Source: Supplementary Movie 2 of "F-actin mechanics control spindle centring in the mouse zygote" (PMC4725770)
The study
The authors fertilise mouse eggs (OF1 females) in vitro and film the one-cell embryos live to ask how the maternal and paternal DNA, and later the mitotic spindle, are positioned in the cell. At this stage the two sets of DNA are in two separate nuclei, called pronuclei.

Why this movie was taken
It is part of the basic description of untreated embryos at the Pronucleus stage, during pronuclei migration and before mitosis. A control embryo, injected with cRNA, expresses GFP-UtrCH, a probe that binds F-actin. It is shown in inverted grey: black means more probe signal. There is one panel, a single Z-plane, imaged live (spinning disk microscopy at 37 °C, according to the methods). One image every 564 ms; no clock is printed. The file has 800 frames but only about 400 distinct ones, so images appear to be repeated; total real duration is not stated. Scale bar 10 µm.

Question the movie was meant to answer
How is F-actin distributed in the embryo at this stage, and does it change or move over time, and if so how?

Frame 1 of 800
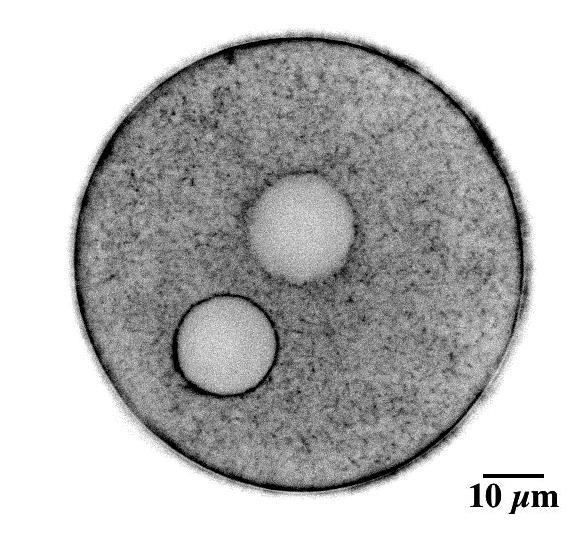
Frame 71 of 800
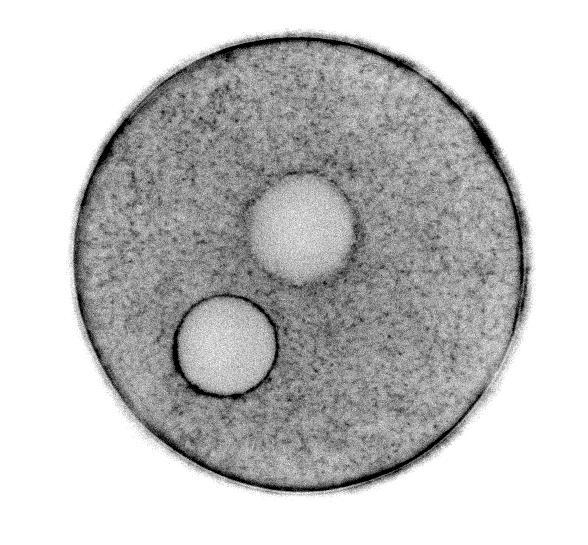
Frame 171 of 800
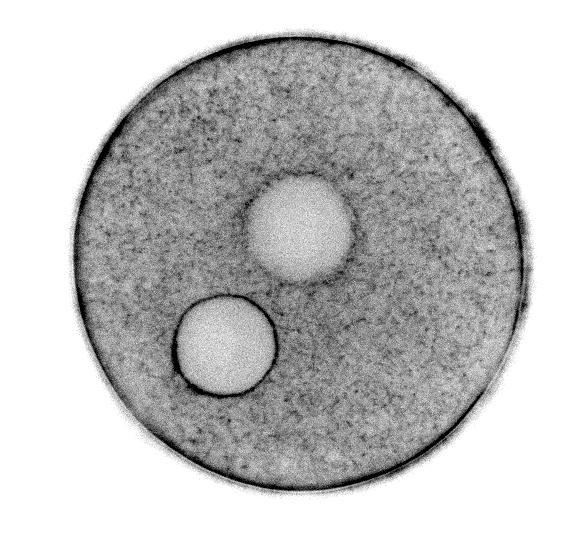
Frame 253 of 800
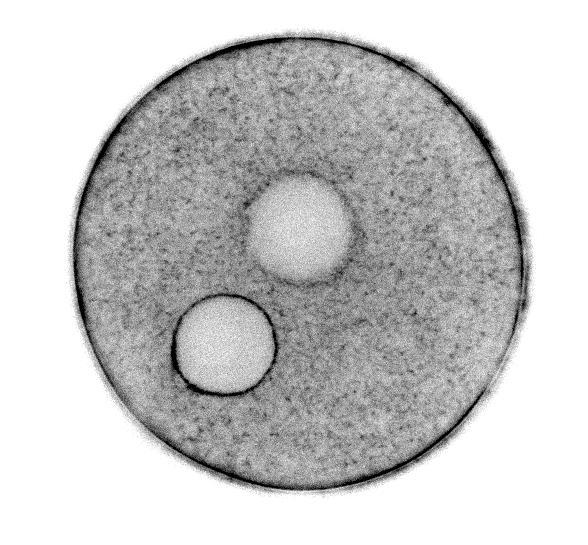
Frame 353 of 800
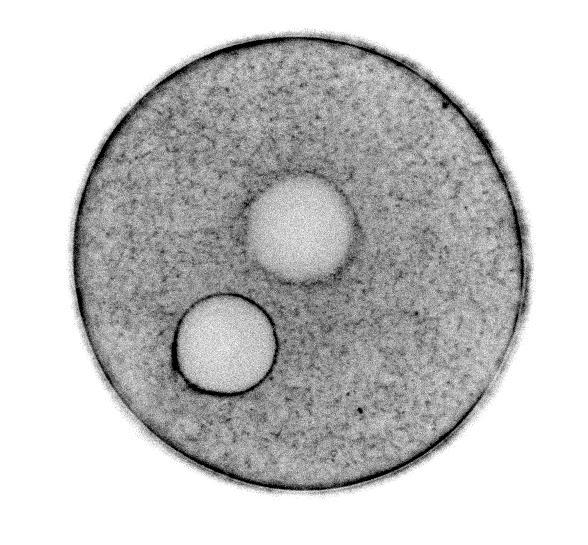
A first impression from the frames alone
The cortex-facing rim becomes a thick, angular crescent as the outer pronucleus shifts slightly inward. Seen: at first the rim follows the round pronucleus closely, with two somewhat thicker stretches on the cortex side. From about frame 411 onward the lateral stretch looks like a straighter, thicker bar with a corner, while the opposite, centre-facing rim stays thin. The outer edge of the bar seems to stay put while the pronuclear edge moves inward by a few tenths of a micrometre. The notes call the rim stable and mention only the displacement. Inference: actin may accumulate or stay tethered behind a pronucleus leaving the cortex, either pushing it (polymerisation or a rear cushion) or holding it back. Established: other work implicates actin nucleators in early peripheral pronuclear movement. A small focal or shape change of a sphere could also widen one side.

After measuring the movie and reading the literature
Nucleus's thick actin rim was there throughout
In one filmed one-cell mouse embryo the outer nucleus has an actin coat that is thicker towards the cell edge, but the thick side is there from the first image, and its apparent growth is best explained by fading and image saturation around a nearly constant structure.

First, the limits. This is one pronucleus in one embryo in one plane, and its thick rim is saturated in the file. The decisive test, unsaturated actin intensity in a Z-stack, cannot be run, and some measurements favour the first reader.

The first reader saw the cortex-facing rim of the outer pronucleus become a thick, angular crescent after frame 411 as the pronucleus moved inwards, and suggested actin building up or tethering behind it.

The thick side is real but not new in the movie. In the first fifth it is 6.6-7.3 px wide (1.1-1.2 µm), against 4.0 px on the right side, and both plates and their corner are visible at the start. The bar's half-maximum width ends where it began (6.58 and 6.61 px) and the lower stretch does not grow. Bar width does not follow the pronucleus's position over the whole movie, and the bar's inner and outer edges move together.

What changes strongly is the display. The cytoplasm fades by about a quarter and the right side drops out of saturation while the bar stays saturated. At a fixed grey level the bar/right-side ratio therefore doubles. The slope of the bar's unsaturated outer flank changes by the same 35% as on the right side.

Against this reading: a cytoplasm-scaled threshold gives the bar 13% more width (0.12 µm). Its normalised excess rises 32% against 3% on the right, though top and bottom rise as much. A rescaled early bar predicts a thinner late bar, in a test spoiled by clipping. After frame 411 bar width weakly tracks inward position (rho -0.5), and the corner widens slightly. A modest real build-up therefore stays possible.

The angular look has a small real part: the bottom edge flattens by 0.17 µm, over about frames 160-280, before the claimed onset. The shift is largely shared with the other pronucleus; the gap to the cortex grows 0.19 µm. A small focal change is not excluded.

Movie 10, the one other informative movie, has a thin patchy rim and no crescent (0 of 1), but its pronucleus is central. The source paper reports denser actin mesh between off-centred pronuclei and cortex (Fig. 2a, 2g), with no rim change in what I read or viewed. The nearest opened paper, PMC7864974, shows actin nucleation at the cell surface pushing peripheral pronuclei inwards. What is left is a static, uneven actin coat in one embryo, with no tested function.

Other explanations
1) Real actin build-up behind a departing pronucleus (push). For: measurements (a)-(e) in the details; actin nucleation behind peripheral pronuclei pushes them (PMC7864974). Against: flat half-maximum width, no growth in the lower stretch, rim excess rising in top and bottom too, mostly shared displacement. The deciding test, unsaturated raw intensity, cannot be run. About 13%.
2) Plate tethered while the envelope peels away. For: corner peak falls 243 to 202 and corner width grows with inward position (rho -0.84, p 0.12). Against: bar edges move together, no widening gap. Ablation and an envelope marker cannot be run here. About 5%.
3) Small focal change or oblique cut as main cause. For: one plane; outer radius 48.4 to 48.8 px. Against: a smooth cut does not readily make a sharp two-plate corner. No Z-stack, so not excluded as a contributor. About 10%.

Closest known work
Nearest: PMC7864974 (opened in part): Spire2/Formin-2 nucleate actin behind peripheral pronuclei and push them inwards; F-actin patches appear below the surface. Same side of the pronucleus; differs in place (cell surface/fertilization cone, early, large movement) whereas here the actin lies on the pronuclear rim with about 10 µm to the cortex.
PMC4725770 (opened; source): cortex-side excess of cytoplasmic mesh near off-centred pronuclei, not the rim.
PMC11549291 (opened in part): F-actin gathered around both pronuclei in fixed zygotes; no crescent in the passages read.
PMC12868199, PMC7028370 (abstract openings only): perinuclear actin rim in other cells; actin shell in starfish oocytes.
Left as new: only a static, uneven rim on one pronucleus in one embryo.

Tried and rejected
Fixed-threshold thickness was rejected because fading alone changes it. Integrated rim excess was rejected as proof of build-up (clipped; rises in top and bottom too). The bleaching simulation of the bar itself was rejected because the bar is clipped; it went against my reading and is reported. The statement that only one pronucleus has a rim was weakened: the upper one has rim/cytoplasm 1.6 against 2.6-3.2, but its edge is also 2-3 times blurrier (slope 17-21 against 48-52 grey/px), so it may be cut off its equator. Rotation: rim features stay at fixed angles. The same width measure does detect the static asymmetry, so it can see a real difference of that size. Not possible here: Z-stack, envelope marker, drug or ablation tests, unsaturated data.

